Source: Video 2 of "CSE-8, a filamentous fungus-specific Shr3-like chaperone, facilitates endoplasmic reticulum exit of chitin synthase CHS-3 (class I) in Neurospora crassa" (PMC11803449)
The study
Chitin synthases build chitin in the fungal cell wall. N. crassa, a filamentous fungus, has two relatives of the yeast chaperone Chs7, which helps a chitin synthase leave the endoplasmic reticulum: CSE-7, studied earlier, and CSE-8. The authors tag CSE-8, image it in living hyphae and study deletion mutants.

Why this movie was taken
To compare the dynamics of the two proteins in one living hypha. The strain is a heterokaryon (a mycelium with two kinds of nuclei) co-expressing CSE-8-GFP (green) and CSE-7-mCherry (shown in magenta, judging from the frames); overlap appears whitish. No treatment is mentioned. Spinning disk confocal was chosen for near real-time imaging, to avoid false overlap caused by scanning delay. Single merged panel, 61 frames, hyphal tip at the right. No clock is printed and the frame interval is not stated. The scale bar is probably 10 µm, as in the related figure, but this is not stated for the movie.

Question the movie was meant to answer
How are CSE-8 and CSE-7 distributed along the hypha, and how do their signals move relative to each other over time?

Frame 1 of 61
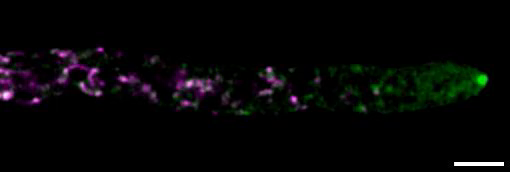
This is a Neurospora crassa hypha, a tube that grows only at its tip. Secretory vesicles, including the chitosomes that carry chitin synthase, travel forward and gather in the Spitzenkörper, a vesicle cluster at the apex that feeds new membrane and wall-building enzymes to the growing dome. Chitin synthases are multi-pass membrane proteins made at the ER. In yeast, Chs7 helps one of them fold and leave, and CSE-7 and CSE-8 are its relatives here. The movie asks whether these two proteins share compartments and move together, or whether one goes further along the route than the other.

At this moment they are segregated along the hypha. CSE-8 forms a compact, bright spot at the extreme apex, where the Spitzenkörper sits, with a finer haze through the apical dome behind it, probably small vesicles too crowded to resolve. CSE-7 is not detectable there. It begins about 21 µm behind the apex and becomes dense from about 40 µm back, in irregular patches and curved strands, many of them also CSE-8-positive. That position fits the network of elongated cisternae, a mix of ER and tubular vacuoles starting 30–40 µm behind the apex, where CSE-7 was placed before (PMC7389182). CSE-8 at the tip is not in itself surprising, because yeast Chs7 also leaves the ER with its cargo. The absence of CSE-7 is more so, since earlier work also found it in the Spitzenkörper core (PMC7389182). A single frame cannot show whether the pools exchange material, or whether the tip is advancing.

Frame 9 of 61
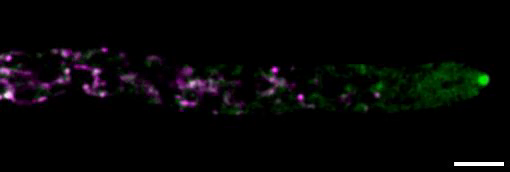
The two CSE-8 pools behave differently. At the apex CSE-8 stays concentrated in one compact spot that moves forward by about 0.3 µm, nearly all of it in the second half of the interval, so the tip is advancing. The fine haze behind it changes texture from frame to frame while keeping its overall extent, as expected if it consists of small, mobile vesicles.

Further back, the CSE-7 compartments persist as recognisable bodies and slowly change place. Two bright CSE-7 bodies behind the apical zone move forward by about 1 and 1.4 µm, while a neighbour nearer the tip barely moves, so simple bulk flow is not the whole explanation; motor-driven transport may contribute. In the rearmost part, CSE-7 strands link up into curves bordering dark spaces, with some CSE-8 along them. This fits a remodelling ER, perhaps around nuclei or vacuoles, which are unlabelled. CSE-7 still does not reach the apex.

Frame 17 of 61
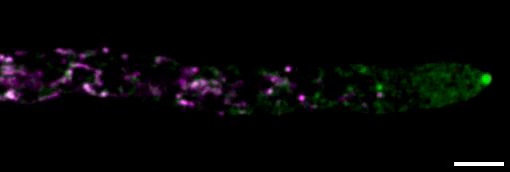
The CSE-7 compartments are moving individually while the tip creeps forward. One bright CSE-7 body behind the apical zone advances steadily by about 2.5 µm (if the bar is 10 µm), several times further than the apical CSE-8 spot, which gains roughly half a micrometre. Its neighbour just ahead stays almost still, so the gap between them roughly halves. This strengthens the case against uniform bulk flow. Motor transport or local cytoplasmic streaming past an anchored compartment could each explain it.

In the rear, the endomembrane is being reshaped. A CSE-7 strand now arches more fully around a dark space, faint CSE-7 signal spreads into a previously darker gap, and a short segment along the hyphal edge lengthens forward into a thin strand carrying some CSE-8. These changes fit ER-like tubules and sheets remodelling, although membrane drifting into the focal plane could contribute. A CSE-8 patch beside that strand contains little CSE-7, so overlap is incomplete even here. CSE-7 remains undetectable at the apex.

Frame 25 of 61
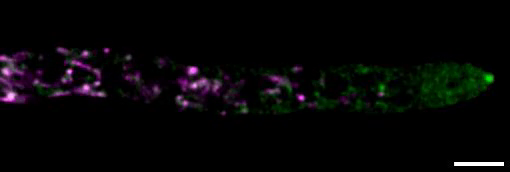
The CSE-7 membranes continue to reshape along the hypha while the tip advances at about its earlier pace, roughly half a micrometre. The advancing CSE-7 body has come to within about 1 µm of its stationary neighbour along the growth axis, gaining about another 1.6 µm but losing about half its brightness on the way. Because the two lie on opposite sides of the hypha, the moving one may be in a different local stream or on a different track. The neighbour stays put over an interval in which the tip moves, so the tip's advance is not the whole sample sliding.

In the rear, the CSE-7 arch loses its curve and becomes a straighter strand. The edge strand slides forward early in the interval, then slows as it lines up with membrane ahead; nearby, a bright CSE-7 body and the CSE-8-rich patch stay in place. This selective movement suggests pulling or extension of ER-like membrane between anchored regions. Another CSE-7 patch brightens into a rounded body, through gathering of membrane or a focal shift.

The apical CSE-8 spot becomes smaller and loses about a quarter of its signal. Its vesicle content may fluctuate, or it may shift out of focus; bleaching is less likely, because CSE-8 further back does not dim. CSE-7 still does not appear there.

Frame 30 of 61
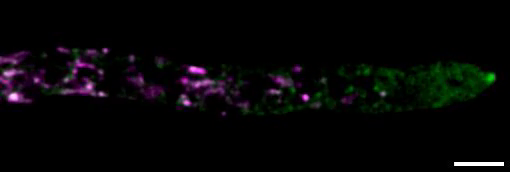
The endomembrane system keeps rearranging locally rather than flowing as a whole. In the rear, the CSE-7 strand along the hyphal edge joins the membrane just ahead of it early in the interval, making one continuous strand that briefly brightens. Its trailing end is then drawn forward by nearly 2 µm and fades, while the CSE-8-rich patch behind it stays put. This fits an ER-like tubule connecting and then retracting toward an anchored site, though part of it could be leaving focus. The bright rear body edges forward by about 0.6 µm. Midway along the hypha, a rounded CSE-7 body stretches along the growth axis, perhaps pulled by a motor or by streaming.

The two bodies behind the apical zone swap behaviour: the earlier traveller goes on by about 0.7 µm, then turns back and ends almost where it began, while its formerly still neighbour advances about 0.8 µm. That argues against permanent anchoring and favours intermittent transport.

The tip advances by about 0.3 µm over this shorter interval, close to its earlier pace. A small CSE-8-poor area in the apical haze persists and keeps pace with it, perhaps an unlabelled organelle excluding vesicles. CSE-7 remains undetectable at the apex.

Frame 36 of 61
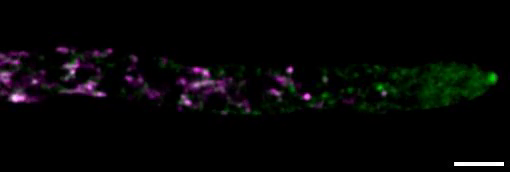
The endomembrane system now shows movement in both directions. Behind the apical zone, one CSE-7 body stays nearly still, while the one on the opposite side of the hypha shifts back by about 1.5 µm, mostly early in the interval, and regains its brightness. In the rear, a CSE-7 patch draws backward and breaks up, while the bright body at the hyphal edge first keeps its place, then stretches forward. Opposed, stop-and-go movement fits motors pulling membrane along cytoskeletal tracks better than streaming alone, although no track or motor is labelled. Midway along, the elongated CSE-7 body divides into two lobes beside the neighbouring membranes, through fragmentation or a change of focus.

At the apex, the CSE-8 spot looks rounder while the tip keeps the pace it had before. The CSE-8-poor area in the haze persists for most of the interval, then fills within the last few frames: whatever excluded vesicles probably moved out of focus or away. CSE-7 still does not reach the apex.

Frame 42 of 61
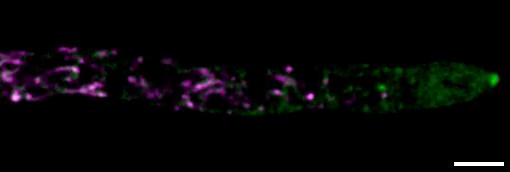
The rear endomembrane is both separating and extending. The bright CSE-7 body at the hyphal edge, which carries CSE-8 too, rounds up as its forward extension narrows at the base; by the end a smaller body with a trailing strand stands apart from it. This looks like membrane being pulled out and then severed, although a thin connection could remain below detection. Just ahead, the edge strand briefly reaches back toward that extension, then fades without a clear lasting link. On the far side of the dark space, a short CSE-7 strand lengthens rearward, late and quickly, into a new arch, with CSE-8 beside its leading end. Tubule growth or a sheet tilting into focus would both fit.

Behind the apical zone, one CSE-7 body resumes its advance (about 0.7 µm) while its opposite neighbour stays nearly still, again stop-and-go.

At the apex the tip advances by another 0.3 µm. The CSE-8 spot loses about a quarter of its signal by mid-interval and regains it by the end. The haze dims at first too, so a focus change may contribute, but the haze recovers less, so vesicle content may also have changed. A CSE-8-poor area reopens in the haze, so vesicle exclusion there recurs. CSE-7 remains undetectable in the CSE-8 spot.

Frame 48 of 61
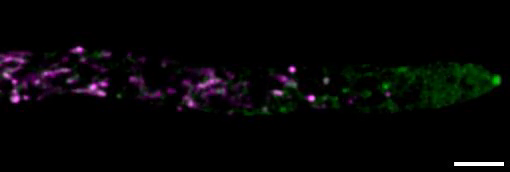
The rear endomembrane is retracting and pulling apart, undoing part of the earlier extension. The CSE-7 arch loses its hooked leading end, which draws back by roughly 1.5–2 µm, and becomes a straighter strand while brightening toward its rear. The CSE-8-rich patch inside the hook stays in place but dims, as does a CSE-7 body beside it, which remains bright. The arch's contact with them therefore looks transient, and the CSE-8-rich membrane does not follow it. An ER-like tubule losing its forward attachment would fit, though a tilt out of focus could contribute.

Nearby, the small body loses its trailing strand, which fades to a remnant, and the edge strand shortens again from its rear. On the opposite edge, a CSE-7 patch gathers and moves forward by about 1.5–2 µm, so neighbouring membranes again move in opposite directions.

At the tip, the CSE-8-poor area largely fills by mid-interval, then begins to open again by the end. The CSE-8 spot advances by about half a micrometre. CSE-7 remains undetectable there.

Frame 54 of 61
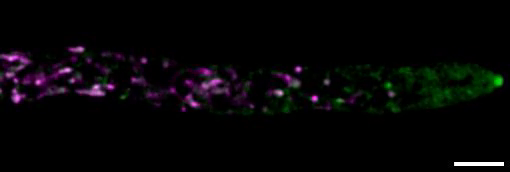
The rear endomembrane is partly reconnecting. The small body standing apart from the bright CSE-7 body at the hyphal edge draws back to it by about 0.7 µm, dims and becomes a shoulder on it, mostly in the first half of the interval. A thin link may have survived between them, although refusion would look similar. Nearby, a dimmer membrane carrying both proteins gathers into an elongated patch. The former arch fades from its rear and brightens at its leading end, which stays where it was, so its membrane seems to be gathered forward, leaving a faint tail. Neighbouring bodies stay put, so remodelling remains local.

Behind the apical zone, both CSE-7 bodies now advance, by roughly 1.2 and 0.6 µm, while a two-protein body just ahead barely moves. Selective transport still fits better than uniform flow.

At the apex, the CSE-8 spot gains about 0.4 µm and brightens by about a fifth, perhaps as vesicles accumulate. The CSE-8-poor area behind it more than doubles and elongates along the growth axis. CSE-7 remains undetectable in the spot.

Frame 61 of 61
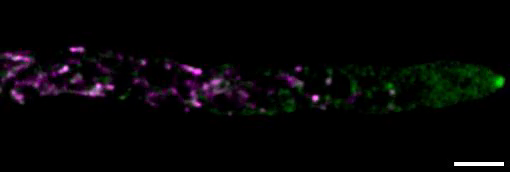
The endomembrane system ends the movie still moving in both directions while the tip goes on advancing, at about half its average pace (roughly 0.2 µm). Midway along the hypha, a diffuse CSE-7 body at the edge slides back by roughly 2 µm, stretches rearward and becomes sharper and brighter, mostly in the second half. Backward pulling by a motor would fit, although entry into focus probably adds to the brightening. The adjoining two-protein cluster stays in place as its CSE-7 dims, so this is again local transport.

Behind the apical zone, both CSE-7 bodies pause. Nearby, one two-protein body also moves back by about 2 µm while losing most of its CSE-7 signal, by dispersal or defocus. In the rear, the bright body at the hyphal edge dims and elongates, and thin membrane links patches along that edge.

At the apex, the CSE-8-poor area stays open for most of the interval and breaks into smaller gaps only in the last frames, so vesicle exclusion there is intermittent. CSE-7 remains undetectable in the CSE-8 spot throughout: the proteins share some distal membranes, but only CSE-8 visibly accumulates at the tip. The movie does not show CSE-8 travelling between these pools.

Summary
In this hypha, endomembranes occupy the distal region, while the apex gathers secretory vesicles for growth. CSE-8 is in both places from frame 1: on distal membranes, in a haze through the dome, and in a compact spot where the Spitzenkörper sits. CSE-7 stays on distal membranes, starting about 21 µm behind the apex and dense from about 40 µm. That fits the network of elongated cisternae, ER plus tubular vacuoles, where CSE-7 was found before (PMC7389182). Over 61 frames the apical spot advances by about 3.5 µm and slows toward the end; without a frame interval this says nothing about whether growth is fast or slow. CSE-7 strands and bodies remodel throughout. An arch present from frame 1 fills out by 17, straightens by 25 and breaks up by 36; a new one extends by 42 and retracts by 48. An edge body seems to sever by 42 but rejoins by 54. Many bodies shift forward overall, by about 2.4 µm in the rear and 4–6 µm behind the apical zone, with pauses and reversals (frames 36 and 61). Sample drift cannot explain this, because neighbours move by different amounts at the same time. A forward creep of the cytoplasm with the tip, plus local transport, would fit; motors remain a guess.

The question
The movie answers the question partly. Distribution is clear: the proteins overlap on many distal membranes, incompletely, and CSE-8 alone accumulates visibly in the dome and apical spot (frames 1, 17, 36, 48 and 61). This differs from earlier work, which also found tagged CSE-7 in the Spitzenkörper core (PMC7389182), so a weak CSE-7 signal here cannot be ruled out. Relative movement is less clear. Some two-protein bodies and strands carry both signals together, while a CSE-8-rich patch stays put as nearby CSE-7 membrane retracts (frames 30 and 48). The apical spot advances without acquiring detectable CSE-7. No CSE-8 is seen travelling from distal membranes to the tip, so exchange between the pools is untested. Small vesicles in the haze cannot be tracked individually.

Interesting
First, a two-protein body behind the dome stays 21–22 µm from the apex throughout (frames 1–61), although each advances over 3 µm. The CSE-7 bodies behind it gain on the tip, by starts and stops. Some endomembrane may be positioned relative to the tip. The spacing is clear, its cause unknown. Labelling the wall as a fixed reference, then perturbing microtubules or actin, would test this.

Second, the CSE-8 spot begins to dim around frame 18, falls to about half its starting signal near 39, and recovers to over four fifths by 59–60. The recovery rules out bleaching as the main cause. From about frame 36 the spot also shifts sideways by about 0.8 µm, from off-axis back to the axis of the dome. Vesicle delivery may fluctuate as the Spitzenkörper repositions; focus could also contribute. Z-stacks with a second Spitzenkörper marker and growth-direction tracking would help.

Third, a CSE-8-poor area in the dome opens and fills repeatedly (seen around frames 9, 25–34, 39–44 and 49–59). An organelle may intermittently exclude vesicles there. Recurrence is moderately certain, identity unknown. Co-imaging mitochondrial, vacuolar and nuclear markers in fast volumes would distinguish an organelle from uneven vesicle density.

